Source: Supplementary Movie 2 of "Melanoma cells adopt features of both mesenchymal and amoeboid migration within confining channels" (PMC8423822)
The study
The authors load human melanoma A375-M2 cells into micro-fabricated PDMS channels (100 µm long, 8 µm high and 8 µm wide, PDMS on all four sides) and film how they behave under 3D confinement, with different channel coatings and with drugs.

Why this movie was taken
It is part of the basic description of cells in channels coated with fibronectin (10 µg/mL), with no drug mentioned. The authors sorted such cells into two classes; this is their example of "phenotype 2". The cell expresses EGFP-paxillin, a focal adhesion marker. Single panel in greyscale, apparently with inverted contrast (darker = more paxillin signal). The channel appears to run vertically. The printed clock goes from 0 to 196 min over 50 frames, about 4 min apart. There is no scale bar; the stated channel width is 8 µm. Live imaging with a 60x oil objective and deconvolution. The direction of migration is not stated.

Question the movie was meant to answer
Where is paxillin in a cell confined in a fibronectin-coated channel, does it form focal adhesions, and how do the two ends of the cell behave over time?

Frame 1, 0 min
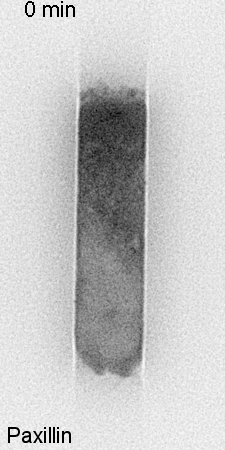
A single A375-M2 melanoma cell plugs the fibronectin-coated channel, pressed against its side walls and stretched to roughly 34 µm, judging by the 8 µm width. On flat fibronectin, integrins bind the matrix and recruit paxillin, talin and vinculin into focal adhesions, which link to actin and pass on myosin II pulling force. Under confinement, a cell can also move with weak or diffuse adhesion, using cortical contractility, blebs and friction against the walls. The movie tests which arrangement this cell uses and whether its two ends behave differently. EGFP-paxillin reports both adhesion-bound and free cytosolic protein, so only discrete, persistent plaques would argue for focal adhesions.

At this moment the cell shows no clear plaques: paxillin is mostly diffuse, and its fine graininess is hard to separate from noise. The distribution is already polarised, however. One half of the cell is rich in paxillin and ends in a ragged, fainter fringe of small protrusions, perhaps ruffles or blebs. The other half is paler, probably because the nucleus excludes much of the paxillin there, and closes in a tapered, two-lobed cap with a modestly enriched rim. Which end leads cannot be told from one frame.

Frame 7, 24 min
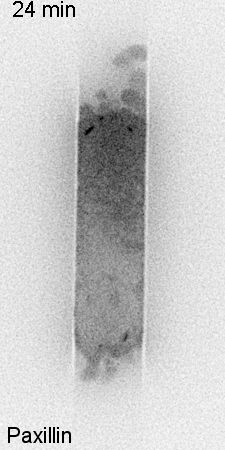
The cell is now building focal adhesions at both ends while its cortex blebs at both ends. Faint paxillin specks visible by 8 min consolidate by 16 min into short, oblique plaques, about 1 µm long. Several sit just behind the margin of the paxillin-rich end, and one lies near the opposite end. The clearest plaque stays in place from 16 to 24 min, so it is probably anchored to fibronectin through integrins and reinforced by actomyosin tension.

Beyond the plaques, rounded protrusions swell and change between frames, which favours blebs over ruffles. They contain only faint, diffuse paxillin, as expected if cytoplasm fills them without forming adhesions. At the paxillin-rich end they reach about 8 µm past the body by 24 min; the farthest may be joined by an out-of-focus neck or be a shed fragment.

The body margins draw in by only 1–2 µm, without net migration. High myosin II contractility, known in A375-M2 cells, could drive both blebbing and plaque growth, with opposing anchors perhaps holding the cell in place.

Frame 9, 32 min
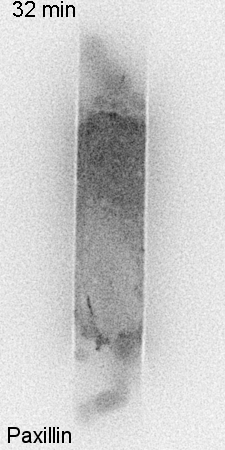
The cell is rearranging its adhesions at both ends while its body stays put. At the paxillin-rich end, the small plaque beside one wall fades by 28 min. The strongest one, traceable since 12 min, is gone by 32 min, so it lasted at least 16 min and then disassembled within about 4, unless it left the focal plane. At the pale end, a smooth oval edge, probably the nucleus, stands clear of the tip from 28 min, 1–2 µm farther back than at 24, and paxillin-rich cytoplasm fills the crescent between; a change of focus could add to this. The earlier plaque there is no longer distinct, but a thin paxillin streak has formed by 28 min. It runs along the oval's edge from a marginal cluster and stays in place at 32 min, suggesting an adhesion aligned with an actin bundle, although a membrane fold could look similar.

Both ends also extend long, faint protrusions: one reaches about 11–12 µm past the paxillin-rich body, then shortens, while another reaches about 8 µm from the pale end by 32 min. The first is continuous with the body, making a shed fragment less likely. Its elongated form and faint internal paxillin streak suggest that not every protrusion is a non-adhesive bleb. Neither end yet behaves as a stable front.

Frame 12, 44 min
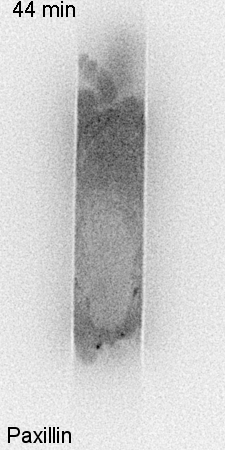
The cell keeps blebbing at both ends while its adhesions turn over beneath, and the body still does not migrate. The pale end's long protrusion is withdrawn by 36 min; a blunt lobe extends about 4–5 µm beside one wall by 40 min and is gone by 44, when a smaller lobe remains beside the opposite wall. The paxillin-rich end likewise swaps its long protrusion for changing rounded lobes. Diffuse paxillin and turnover within about 4 min favour pressure-driven blebs, probably retracted by actomyosin.

At the pale end, the streak fades to a dot by 40 min and is lost by 44, while a short plaque appears near the opposite wall. One rim spot stays put though its intensity varies, perhaps a small anchor between blebs. At the other end, an oblique spot forms at 40 min within about 1 µm of the plaque lost by 32, as if the site were re-engaged, but it does not persist.

The pale oval stays clearly outlined, supporting a nucleus close behind this end; the lost streak ran along its edge, so its link to an actin bundle is less certain.

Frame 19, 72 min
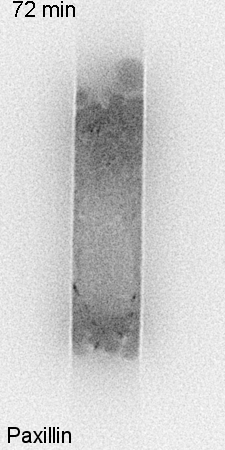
The cell now differs at its two ends: lasting adhesions at the pale end, short-lived ones at the paxillin-rich end. Two small oblique plaques at opposite walls flank the nucleus near the pale end. The one noted at 44 min dims almost to background at 52–56, then is distinct again from 60 to 72 with its centre about 0.6 µm nearer the pale tip, so it may have been renewed rather than simply kept. Its partner is distinct by 48 min, becomes a clear oblique streak by 60 and holds its place to 72. The rim spot also holds its position while its brightness varies. Such persistence favours integrin anchors under actomyosin tension, although cytoplasm squeezed between nucleus and wall could add signal. At the paxillin-rich end, paxillin specks appear behind the margin and mostly fade or change position within a few minutes.

Both ends still bleb. The paxillin-rich end produces the larger lobes: one is roughly 4 µm across at 52 min, shrinks by 56 and is then replaced. The nuclear outline recedes about 1.3 µm from the pale tip after 56 min as paxillin-rich cytoplasm fills the gap, so the nucleus has probably shifted or changed shape. The body margins show no net migration, perhaps because anchorage resists it.

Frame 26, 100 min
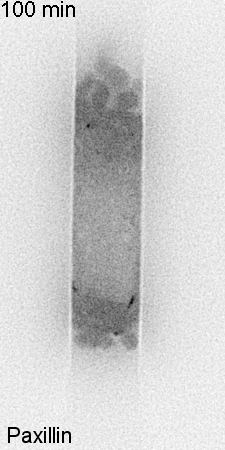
The cell is maturing one adhesion at its pale end while its cortex keeps blebbing at both ends. Of the two plaques beside the nucleus, the one that had dimmed at 52–56 min strengthens from 80 to 88 min and lengthens to about 1.4 µm by 96–100, staying within about 0.5 µm of its place. That oblique growth on a nearly fixed site fits an integrin anchor reinforced by actomyosin tension. Its partner at the opposite wall shrinks to a small spot by 84–92 and has only partly recovered by 100. The rim spot stays put through about 92 min, then disappears, and another forms elsewhere along the rim by 100.

At the paxillin-rich end, one spot is distinct at 84 min and a second at 88; the second is lost by 92, but the first lasts to 100, so adhesions here are not uniformly short-lived as noted at 72 min.

Diffuse, transient lobes still favour blebbing outside a more clearly bounded body; the longest, at 84 min, is a thin protrusion reaching 11–12 µm from the paxillin-rich end. The nuclear edge recedes about another 1.8 µm from the pale tip, and cytoplasm at the two ends is now about equally rich in paxillin. Yet the body does not migrate: local anchorage has not become directed traction.

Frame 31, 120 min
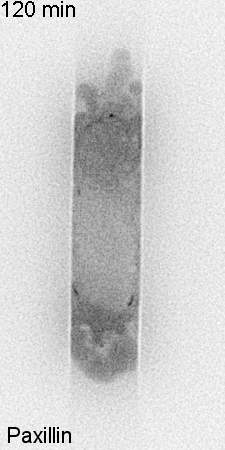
The cell has just pushed out a broad protrusion at its pale end, its first there to span the channel. Through 116 min this end makes only separate, changing lobes; within the next 4 min one rounded lobe, or several merged, reaches about 6 µm past the body margin. The speed, smooth outline and diffuse, plaque-free paxillin favour pressure-driven blebbing, with cytoplasm flowing past weakened cortex. Paler gaps and a dense finger behind it may be folds or remnants of the old margin.

The two plaques beside the nucleus hold their sites as this happens. The one that shrank before 100 min re-extends into an oblique streak by 104–108; its partner weakens to 112 and partly recovers. Both persist, so they remain candidate anchors. The rim spot fades after 108.

At the paxillin-rich end, an approximately 10 µm protrusion at 104 min is gone by 108. Most marginal spots there come and go, but one in the middle of the margin returns at 112 and strengthens through 120. The body margins stay put: this is expansion at one end, not yet migration.

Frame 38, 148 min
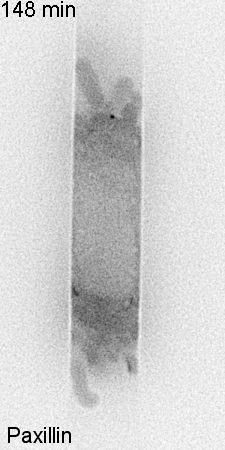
The cell has built its first distinct adhesion inside the protrusive zone at the pale end, about 7 µm beyond the older plaques. The channel-wide protrusion does not last: it breaks into separate lobes by 124–128 min, then changing lobes refill the space. A paxillin plaque appears in one beside a wall at 144 and lengthens from about 1 to 2 µm by 148, staying near its site. This suggests integrins there have engaged fibronectin under actomyosin tension, so a bleb may be converting into an adhesive protrusion. Beside the opposite wall, a plaque-free curved finger reaches about 7 µm.

The older pair holds its sites, though one is fainter by 148. The paler zone extends roughly 2–3 µm toward the paxillin-rich end, so the nucleus has probably shifted or spread that way.

That end still blebs, but its dark marginal spot persists throughout, so not all its spots are transient; being compact and non-elongating, it could be an aggregate. The body still does not migrate.

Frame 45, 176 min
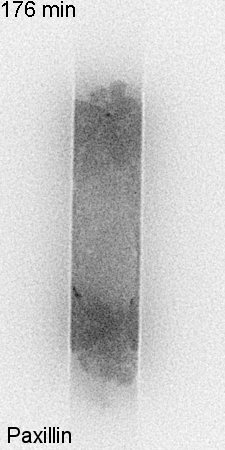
The cell does not keep the adhesion it built inside the protrusive zone: that plaque is gone by 152 min, so the suggested conversion of a bleb into an adhesive protrusion was not sustained. Rounded, plaque-free lobes instead succeed one another there, three lying side by side at 168.

The older pair beside the nucleus outlasts all of this. One lengthens to nearly 2 µm by 160 and stays prominent; its partner sharpens, then fades again. Both keep their sites, fitting integrin anchors that vary in actomyosin load, though focus may add to the flicker.

After 168 the paxillin-rich end withdraws its long lobes and evens out its margin. On one side cytoplasm fills roughly 2 µm between the old rim and the lobes, leaving the dimming spot behind inside the cell, but the average edge does not advance. The pale end also loses the gaps between its lobes, with one broad lobe remaining at 176. Bleb bases have probably widened and merged with the body, so this is redistribution at both ends rather than expansion or migration. The stronger signal at 176 affects nucleus and cytoplasm alike, so it reflects image acquisition rather than paxillin recruitment.

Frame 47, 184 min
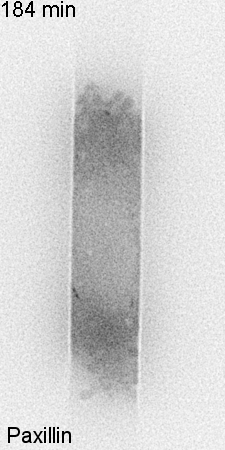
The cell fills out its pale end a little further, without a matching withdrawal at the other. The broad lobe there spreads to one wall by 180 min and is continuous with the body by 184, when the dense margin along that wall lies about 1.5 µm farther out than at 176 and its outer edge about 1 µm farther, with only small lobes beyond. The paxillin-rich end keeps its average edge within about 0.5 µm; its fringe merely divides into separate lobes, so blebbing resumes. Cytoplasm has probably flowed into the pale end's merged lobe, perhaps pushed by actomyosin contraction elsewhere, but this is not movement of the whole cell.

The plaques beside the nucleus stay near their sites while the nuclear outline shifts about 0.7 µm toward the pale end past them, which supports anchorage to fibronectin. Both blur at 180, one almost to background, and partly sharpen by 184, so part of their flicker is probably focus. The new margin forms no distinct plaque. The spot at the opposite end barely moves as the lobes around it change, so it may be anchored after all. The lower signal at 184 affects nucleus and cytoplasm alike and does not show paxillin loss.

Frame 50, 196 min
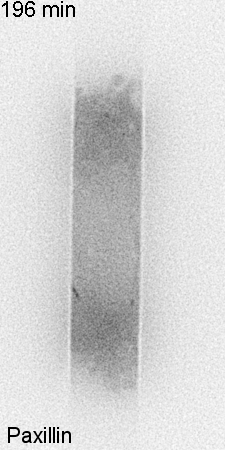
The cell ends the movie where it stood, with small changes at both ends rather than migration. At the paxillin-rich end, separate lobes broaden by 188 min and merge into a nearly continuous margin by 192–196, with a thin protrusion and then small lobes beyond. The average edge moves out by only about 0.6 µm at 188 and has mostly returned by 196, so the lobes have filled in and evened out rather than advanced. Cytoplasm has probably filled the blebs as their bases widened, as after 168 min. The pale end loses its outermost small lobes, becomes smoother and gives back most of the micrometre it gained by 184. That gain was a brief fluctuation, not the start of migration.

The spot near the paxillin-rich margin sharpens at 188, then fades in place, so it neither advances nor builds into a plaque. Beside the nucleus, one plaque stays distinct and its partner faint, both near their old sites. The former has been traceable since 48 min, about 150 min in all, supporting a few durable integrin anchors in a cell whose paxillin is mostly diffuse and whose two ends bleb without either becoming a lasting front.

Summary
A confined melanoma cell can pull through integrin-based focal adhesions, or use cortical contraction, blebs and wall friction. This A375-M2 cell shows signs of both and stays put. At 0 min its paxillin was mostly diffuse and concentrated in one half, with the probable nucleus in the other. By 16–24 min short plaques had formed near both ends while rounded, plaque-free lobes swelled and shrank beyond them, probably blebs driven by actomyosin pressure. From about 48–60 min two oblique plaques near opposite walls persisted beside the nucleus. They varied in strength; one kept its site to the end, while the other dimmed briefly at 52–56 and settled about 1 µm nearer the pale tip. The pale end made a channel-wide protrusion at 120 min and a plaque inside one lobe at 144–148, but neither lasted. After 168 min lobes merged and gaps filled at both ends, with edge changes of only about 1–2 µm that largely reversed. The dense body remained about 30–32 µm long, or 33–37 µm with most of its lobes, without sustained migration.

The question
The movie answers this partly. EGFP-paxillin is mostly diffuse through the cytoplasm, but the cell also forms a few small plaques that are probably focal adhesions, mainly near the pale end (44, 100, 176 and 196 min). They sit behind the margin more than in the protrusions. The most durable one can be followed at one wall from 48 to 196 min, about 150 min. Its partner at the opposite wall is seen from about 40–44 min but is faint at 52–56 and again after 180. Both ends bleb repeatedly, and neither becomes a lasting front (44, 100 and 176). Paxillin alone cannot prove integrin engagement or traction, and one cell cannot define the phenotype.

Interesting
First, the paler zone shifts about 4 µm toward the originally paxillin-rich end between 28 and 100 min, then only fluctuates. The two ends are about equally dense by 72 min, and the pale end is slightly denser afterwards. The nucleus may be recentring as front–rear asymmetry fades. I am fairly sure of the shift, less so of its cause. A nuclear dye plus a volume marker would test it. Total signal also falls by over a third, probably through bleaching, but that alone would not reverse which end is denser.

Second, the longest-lived plaques flank the nucleus near the walls. Nuclear wedging or actin cables might stabilise them, though this is a guess. Label actin and vinculin, measure paxillin exchange by FRAP, then block integrin β1 or disrupt LINC complexes.

Third, the plaque inside a lobe at 144–148 min was gone by 152. A bleb may briefly engage fibronectin but fail to reinforce the contact. Confidence is low, since there was one such event and focus varies. Faster z-stacks with membrane and actin markers, comparing fibronectin with a non-adhesive coating, would show how often this happens.

